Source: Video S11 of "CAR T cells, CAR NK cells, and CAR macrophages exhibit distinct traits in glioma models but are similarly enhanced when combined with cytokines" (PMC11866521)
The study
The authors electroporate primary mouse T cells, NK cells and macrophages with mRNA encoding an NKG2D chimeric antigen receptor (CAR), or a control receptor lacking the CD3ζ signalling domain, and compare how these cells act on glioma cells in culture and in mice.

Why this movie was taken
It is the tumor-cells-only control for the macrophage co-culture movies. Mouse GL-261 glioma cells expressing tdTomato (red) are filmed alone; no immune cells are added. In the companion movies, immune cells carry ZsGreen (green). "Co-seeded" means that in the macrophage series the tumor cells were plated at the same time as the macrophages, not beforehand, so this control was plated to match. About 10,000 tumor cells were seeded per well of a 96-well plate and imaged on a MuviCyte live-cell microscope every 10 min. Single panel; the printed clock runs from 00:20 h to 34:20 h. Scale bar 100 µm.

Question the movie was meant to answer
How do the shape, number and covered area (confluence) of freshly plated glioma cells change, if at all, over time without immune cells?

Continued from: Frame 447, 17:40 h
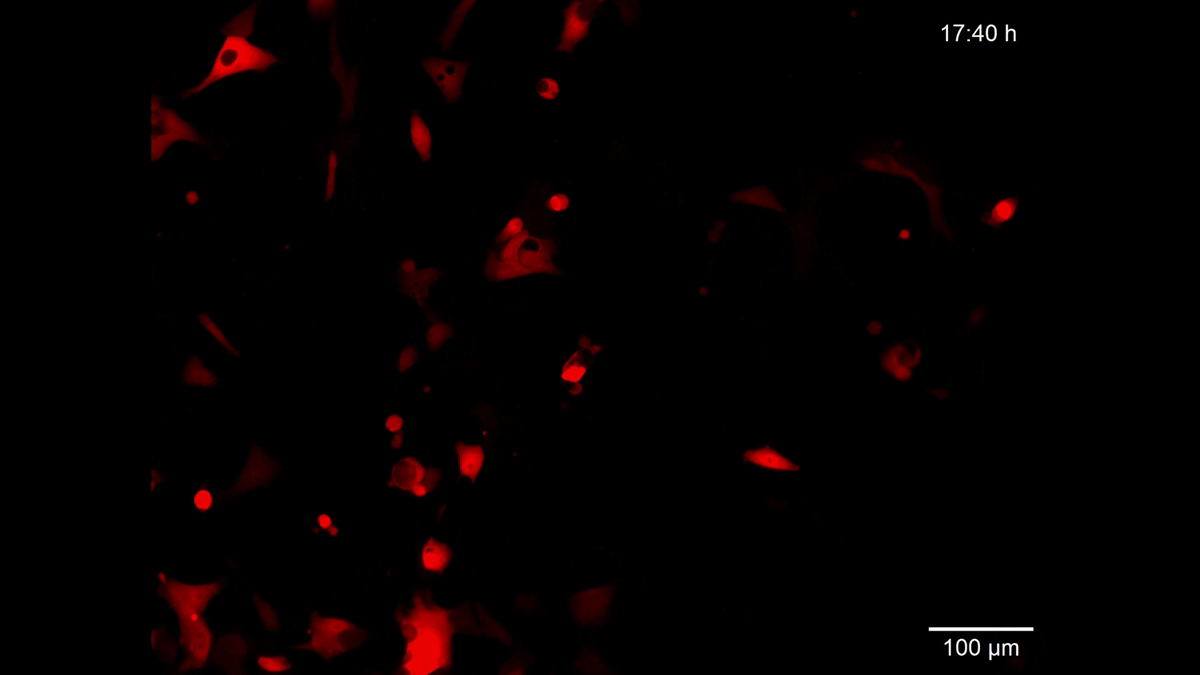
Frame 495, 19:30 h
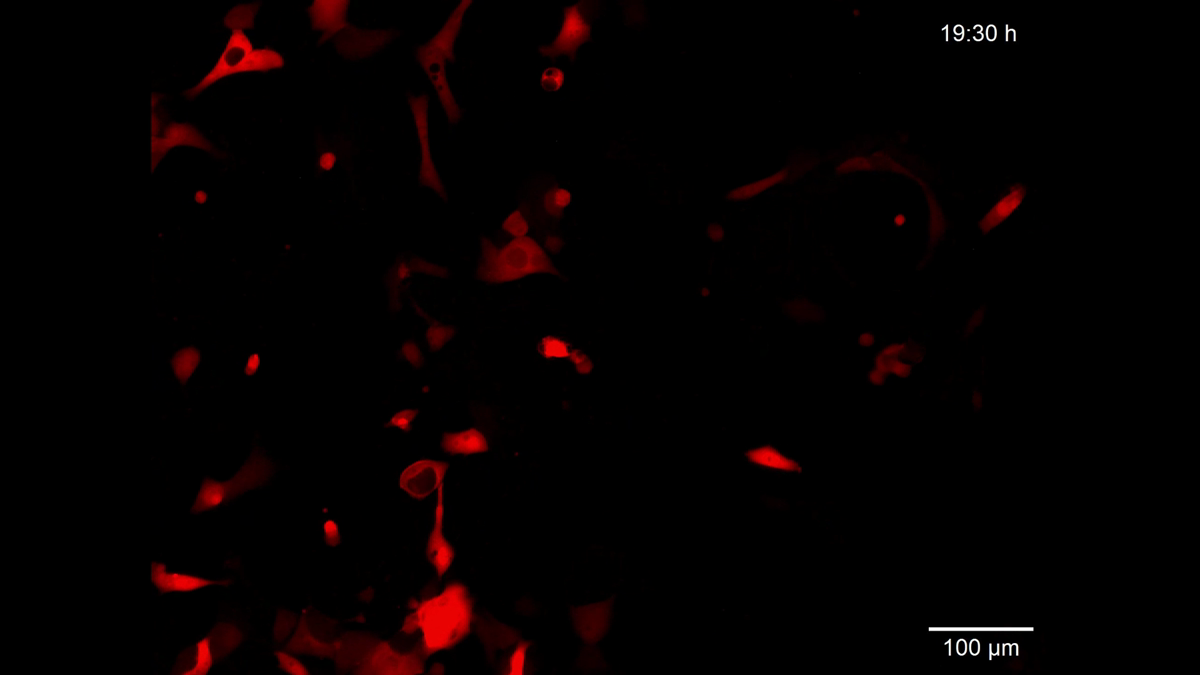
The glioma cells now turn over their adhesions in both directions: late attachers spread while some established spindles round up. At lower left, a bright cell still a disc at 17:50 h is angular by 18:10 h and a dimmer wedge against its spread neighbour by 19:30 h, so attachment here can take 18 h. Near the top, two cells lengthen; the upper left-centre spindle goes from about 50 to over 100 µm and narrows at the middle while its ends widen, as if two attached ends were pulling against each other. Conversely, two slim spindles collapse into small bright bodies, one by 18:30 h and one by 18:40 h. Mitotic rounding or loss of adhesion could explain this; neither has divided.

The lower-centre rounded body becomes a thin ring by 18:10–18:20 h, probably a swollen vacuole pushing cytoplasm aside or an engulfed unlabelled body. A thick process then links it to the cell below, probably a protrusion, though cells pulling apart could draw out the same strand. The central cell's hole closes by 19:10 h, so such spaces can be reversible. Covered area is now about 7% of the field, roughly twice its starting value, without a new convincing division.

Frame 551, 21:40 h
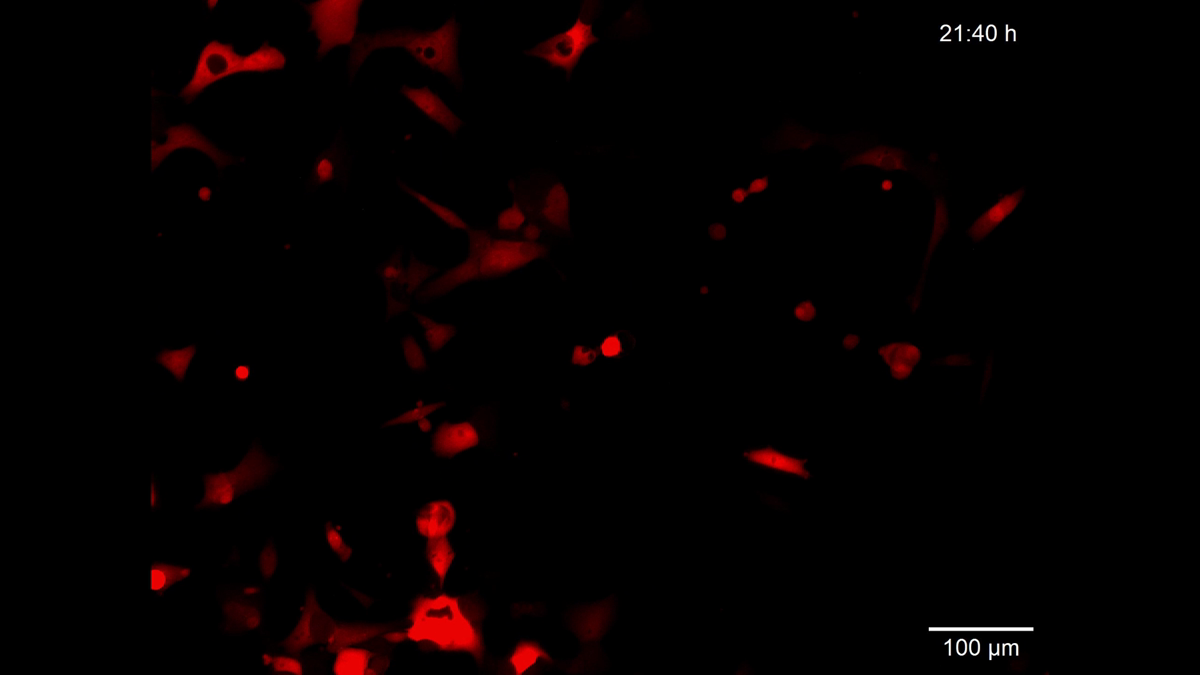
The glioma population now gives its strongest evidence of division so far. In the upper left-centre, the long spindle stretches to about 125 µm, thins to a thread and parts by 20:30 h into two bodies that each carry on as a separate spindle. This is the cell that became two bodies at 11:30 h and then looked single. The daughters probably stayed joined by a bridge for about 9 h, until spreading gave them enough traction to break it, as re-plated fibroblasts can do (PMC5823655). A binucleate cell torn in two by migration is the alternative.

At right, a spindle about 45 µm long shortens, is a sphere from 20:50 to 21:10 h and is two similar small bodies by 21:20 h, still adjacent at 21:40 h. This is the order expected of mitosis, though fragmentation is excluded only if both bodies respread.

The lower-centre ring cell refills: its dark space shrinks as the rim thickens, and it draws against its neighbour as their link shortens. This could be a vacuole losing fluid or the neighbour sliding over it. The bright cell below opens its own dark space. The left-hand spindle that collapsed at 18:30 h is a smooth disc by 19:50 h and does not divide, so loss of adhesion now seems likelier than mitosis. Confluence stays low.

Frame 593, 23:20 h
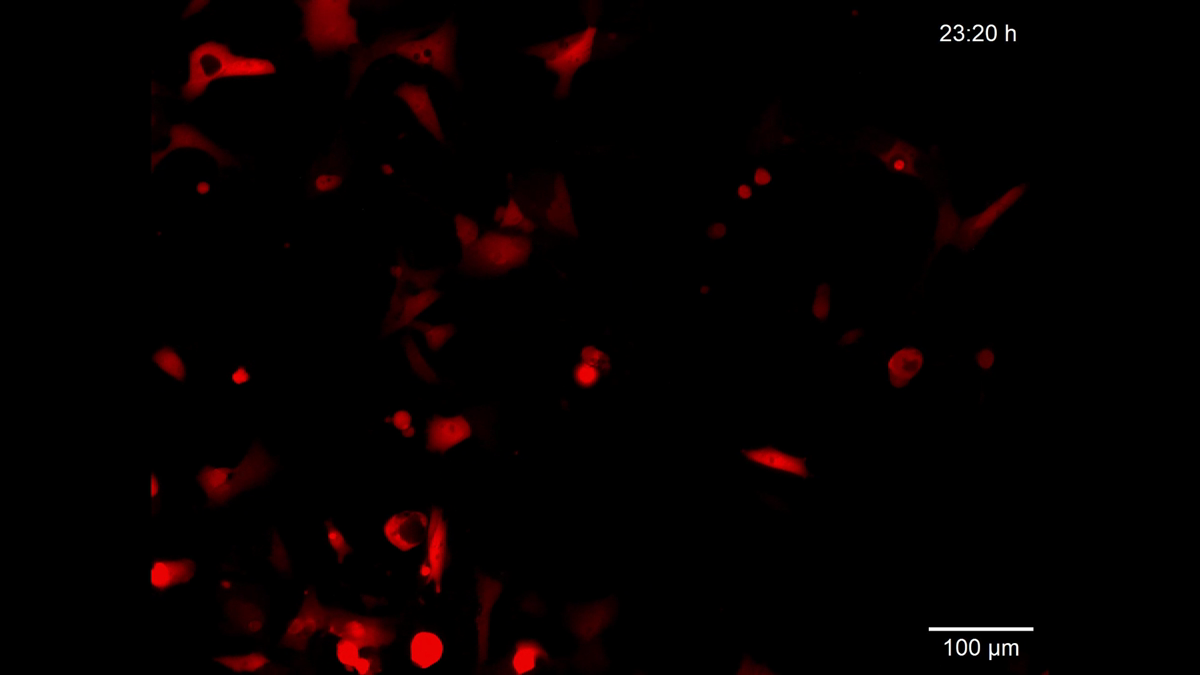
Glioma cells in contact now pull past and release one another, while some spread cells lose their grip. In the lower centre, the spindle slides up over or under the ring cell by 22:30 h. By 23:00 h it lies alongside, and the ring cell is again a thin rim around a large dark space, so the "refilling" I reported was probably partly this overlap, not a vacuole losing fluid.

The bright spread cell below contracts, its dark cleft closes by about 22:30 h, it leaves a small bright fragment, and it is a smooth disc about 30 µm across by 23:20 h. Mitotic entry is possible, but loss of adhesion fits this slow retraction equally well. A nearby spindle rounds into unequal lobes, suggesting blebbing.

The bright central cell swings around its dim partner, briefly strung out at 23:00 h, then returns, as if tethered but barely attached to the plastic. The right-hand pair stays round and has not respread, so its division remains unconfirmed. Confluence stays low.

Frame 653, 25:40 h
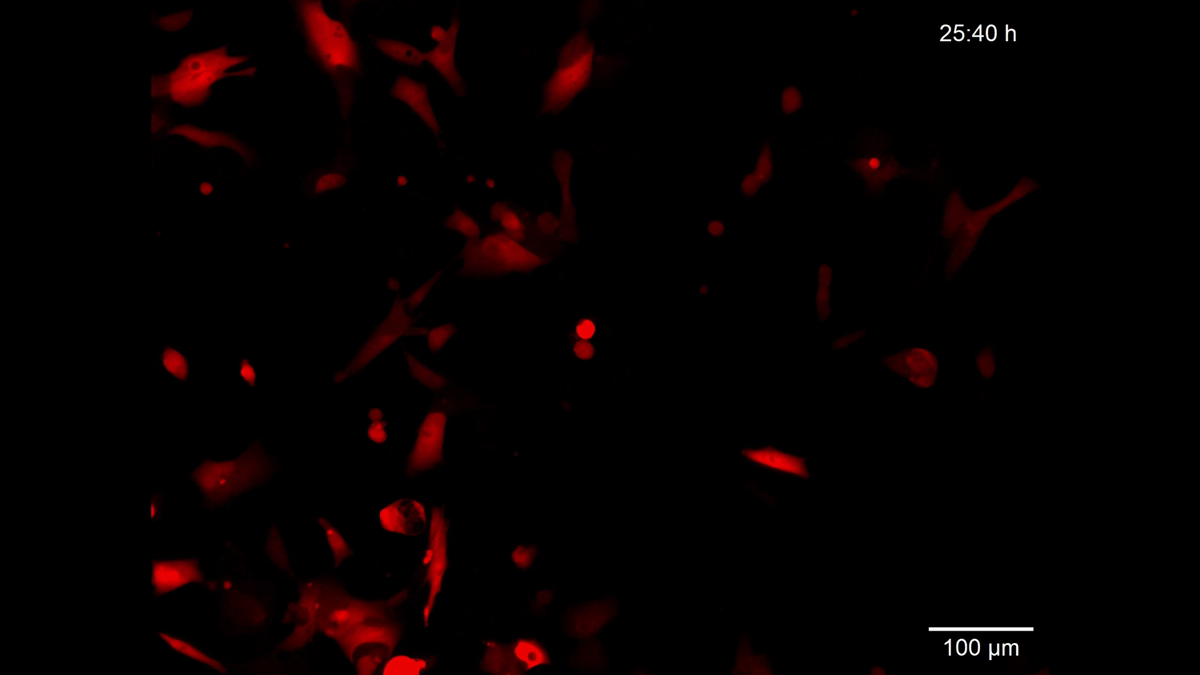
The glioma cells keep exchanging grip for protrusion, so shape changes far more than confluence, which stays low. In the left-centre group, a dim cell extends steadily from about 24:00 h into a tapered process, spanning roughly 100 µm by 25:40 h, and the bright cell below it elongates. Rac-driven actin growth at one end, anchored by new adhesions, probably powers both.

Loss of grip can be faster: the thin spindle near the bottom edge is still spread at 24:00 h but by 24:10 h has parted into a small round body and a lower piece that stays spread with a thread at its tip. One cell may have let go of another lying along it. The round body turns lobed, then single again, favouring blebbing over division.

At right, the upper member of the proposed daughter pair elongates from 24:40 h, but the two then look like one two-lobed body, so division is supported yet unproven. A dim spread cell touches it by a long process until 25:30 h, then lets go and is a smooth sphere at 25:40 h, fast enough to suggest mitotic entry. The bright bottom disc turns oval, then lobed, and slips partly out of view, leaving possible mitosis untested.

The central cell pulls away from its partner, stays joined by a beaded strand at 24:00 h, then returns, supporting a tether. Strands cross the ring cell's dark space, suggesting several vacuoles.

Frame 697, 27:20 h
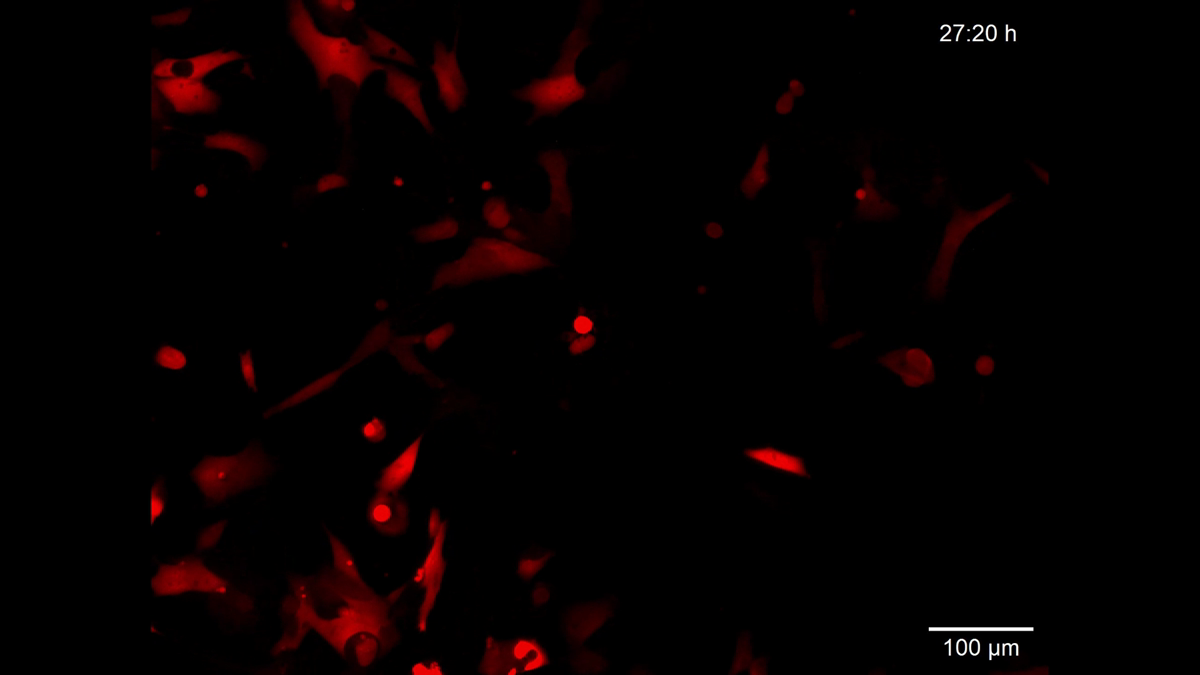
One glioma cell now follows the sequence expected of mitosis. At upper right, the dim cell that rounded at 25:40 h stays a single sphere about 24 µm across to 26:20 h and is two equal bodies at 26:30 h, with total tdTomato almost unchanged. Some 50 min as a sphere and then equal halves fits cleavage better than blebbing, though neither half has respread. The two-lobed body below it becomes a single spindle; joined daughters have looked single here before, so its division is neither confirmed nor excluded.

In the lower sheet, a round body about 23 µm across sits inside a dark space about 35 µm wide, ringed completely by labelled cytoplasm from about 26:00 h. A cell engulfed in a vacuole would look like this, and entosis in epithelial cancers starts with detachment (PMC12524069); a cell lying over a gap is the alternative. In the lower-centre ring cell, tdTomato gathers by 26:00 h into a compact sphere about 18 µm across beside a dim, swollen shell. The sphere shifts around the shell, sits on a stalk at 26:20–26:30 h and overlies it at 27:20 h, either contracted cytoplasm separating from a huge vacuole or a second cell.

The left-centre process lengthens about another 80 µm, and from 26:30 h tdTomato thickens within it behind a narrow waist, so the cell body is probably being pulled forward. Confluence remains low.

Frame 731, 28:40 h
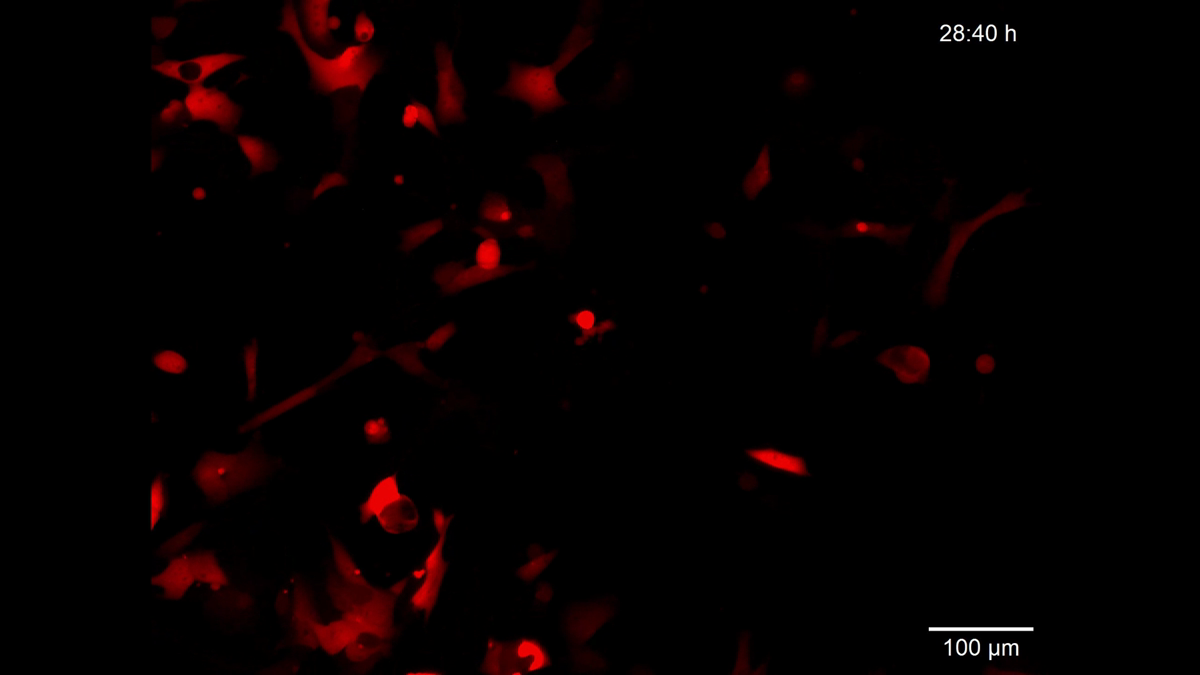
Glioma cells now round up fast enough to suggest mitotic entry. In the upper centre, a broad sheet is still flat at 28:00 h, but by 28:10–28:20 h a bright oval about 25 µm wide stands over a narrower dim cell. The sheet was probably two overlapping cells, one of which released its adhesions while cortical tension thickened it. It has not divided by 28:40 h, so mitosis is untested. Near the top, a rounded body beside a tapered cell becomes two unequal lobes by 28:20 h, fitting either cleavage or blebbing.

The upper-right pair becomes one disc at 28:10 h, about 20 µm across, smaller than the 24 µm parent sphere yet about twice as bright, then blurs from 28:30 h. Two loosely held daughters rolling until one lies over the other, then drifting above the focal plane, fits better than re-fusion, so the division stays likely but its outcome is lost.

The left-centre cell advances its tip about 30 µm while its rear narrows to a thin link with its neighbour, continuing front-led migration. In the ring cell, the sphere merges in outline with the contracting spindle above, leaving the swollen, partitioned shell; this favours a sphere separable from the shell, though overlap hides its fate. In the lower sheet the ringed body slides to one side of its dark space and joins the wall. Confluence remains low.

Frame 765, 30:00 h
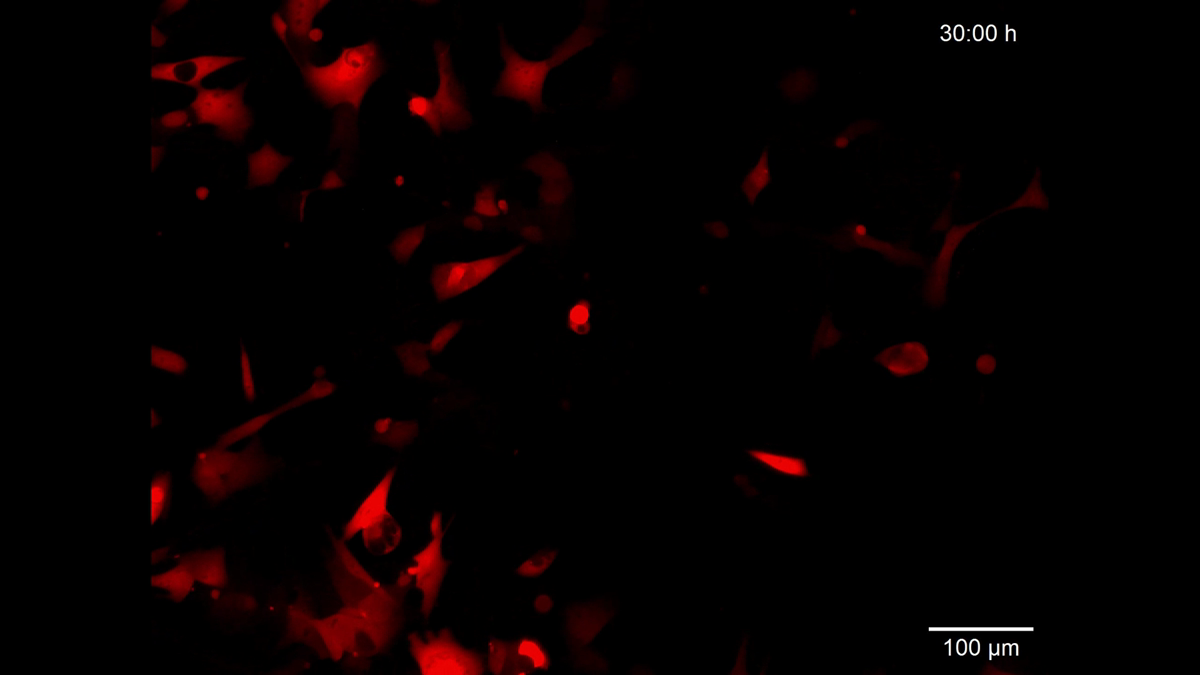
Mitosis now runs close to completion in one glioma cell, giving this movie's most complete division sequence. The upper-centre cell that rounded by 28:20 h is two similar bright bodies by 28:50 h, separate at 29:00 h, and both flatten against the dim cell below by 29:30 h. Prompt respreading of both halves argues against fragmentation: after cleavage, daughters rebuild integrin adhesions as cortical tension falls. By 30:00 h overlap makes them and the dim cell look like one wedge. The two lobes near the top become one disc, so I withdraw cleavage there.

The left-centre migrating cell loses its link by 29:20 h, then its rear retracts about 40 µm, mostly after 29:40 h, as if a last adhesion gave way. The spindle beside the ring cell stretches to about 80 µm while the shell stays partitioned, supporting two separate cells. In the lower sheet the dark space that held a round body is now empty, the body having merged with or slipped behind the wall. A bright, broad cell enters at the bottom edge, adding covered area without proliferation; confluence remains low, about 10% of the field.

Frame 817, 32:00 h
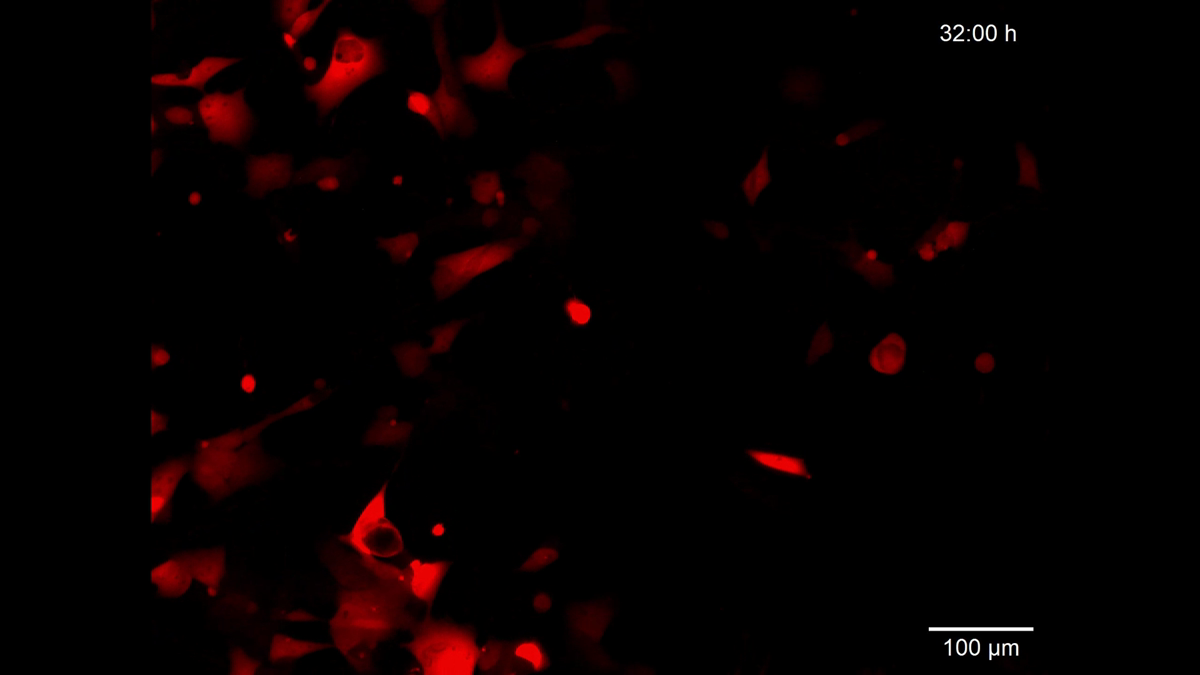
Loss of grip dominates this interval: several glioma cells retract at different speeds. The slim left-hand spindle shortens from about 55 µm, brightening as it thickens, and is a smooth disc by 32:00 h, a slow detachment or possible mitotic entry. The long right-hand spindle is still spread at 31:00 h but a short, bright, lobed body by 31:20 h, having lost its thin link to a neighbour. Its several unequal lobes favour abrupt adhesion failure with blebbing over division.

In the lower centre, a branched cell pulls into a compact wedge by 30:40 h, leaving a round body about 12 µm wide. Contraction probably snapped off cytoplasm, though a small attached cell could have parted.

The partitions in the shell give way to one large dark space, and the spindle's bright cytoplasm now curves around it. This weakens my two-cell reading: the spindle may be wrapping another cell or may own the vacuole. The proposed daughters stay hidden within one flat wedge, and confluence remains low.

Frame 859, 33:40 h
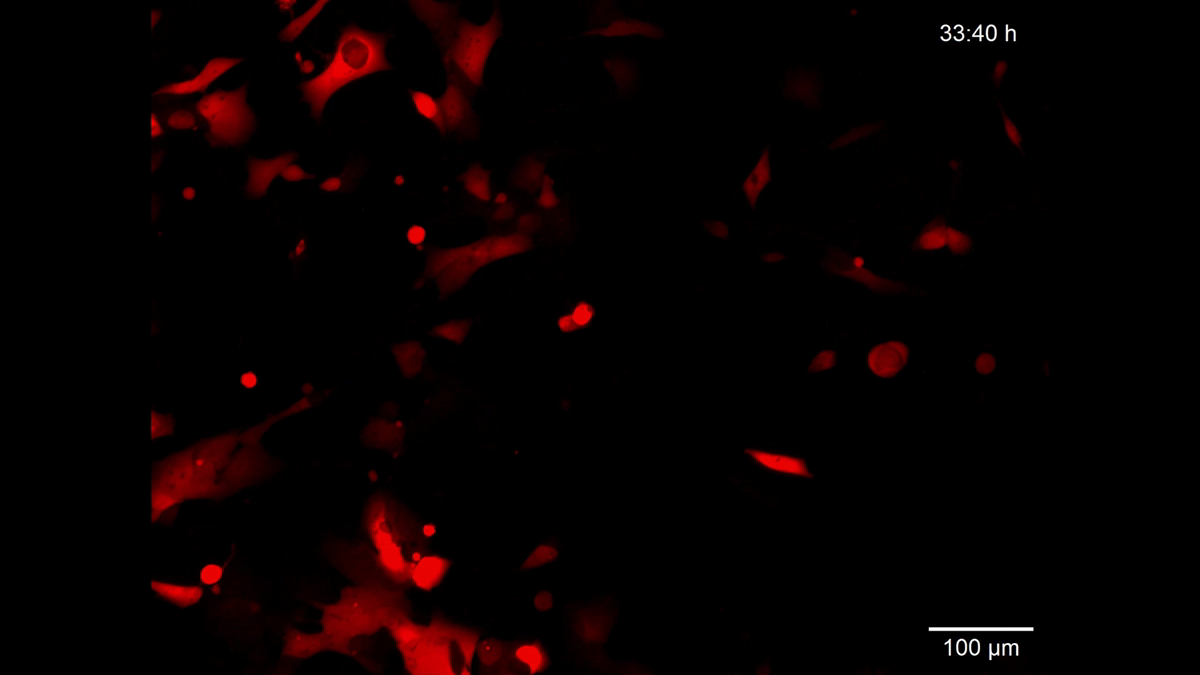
The glioma cells now both release and rebuild adhesions. At right, the several-lobed body left by the long spindle settles into two similar wedges meeting at a seam from about 32:30 h. Blebbing is common during cytokinesis in other cells, and paired respreading would suit daughters. But the spindle collapsed within 10 min without a single rounded stage, and a second slim process or cell lay alongside it beforehand, so two overlapping cells retracting and respreading fit at least as well.

The lower-centre dark space persists to 32:30 h but is lost by 32:50 h, leaving a bright, irregular column within a dim, widening film. Total tdTomato there hardly changes to 33:00 h, so the shell probably collapsed and flattened with its cytoplasm still enclosed, which argues against a cell bursting; cell ownership stays unresolved.

At lower left, a broad patch parts into two compact bodies by 32:20 h, and one rounds by 33:40 h. A cell in the upper left-centre rounds between 33:00 and 33:10 h; mitotic entry is untested in both. The older left-hand disc remains undivided, favouring detachment. The left-centre cell joins its edge neighbour into a sheet with gaps; overall confluence stays low.

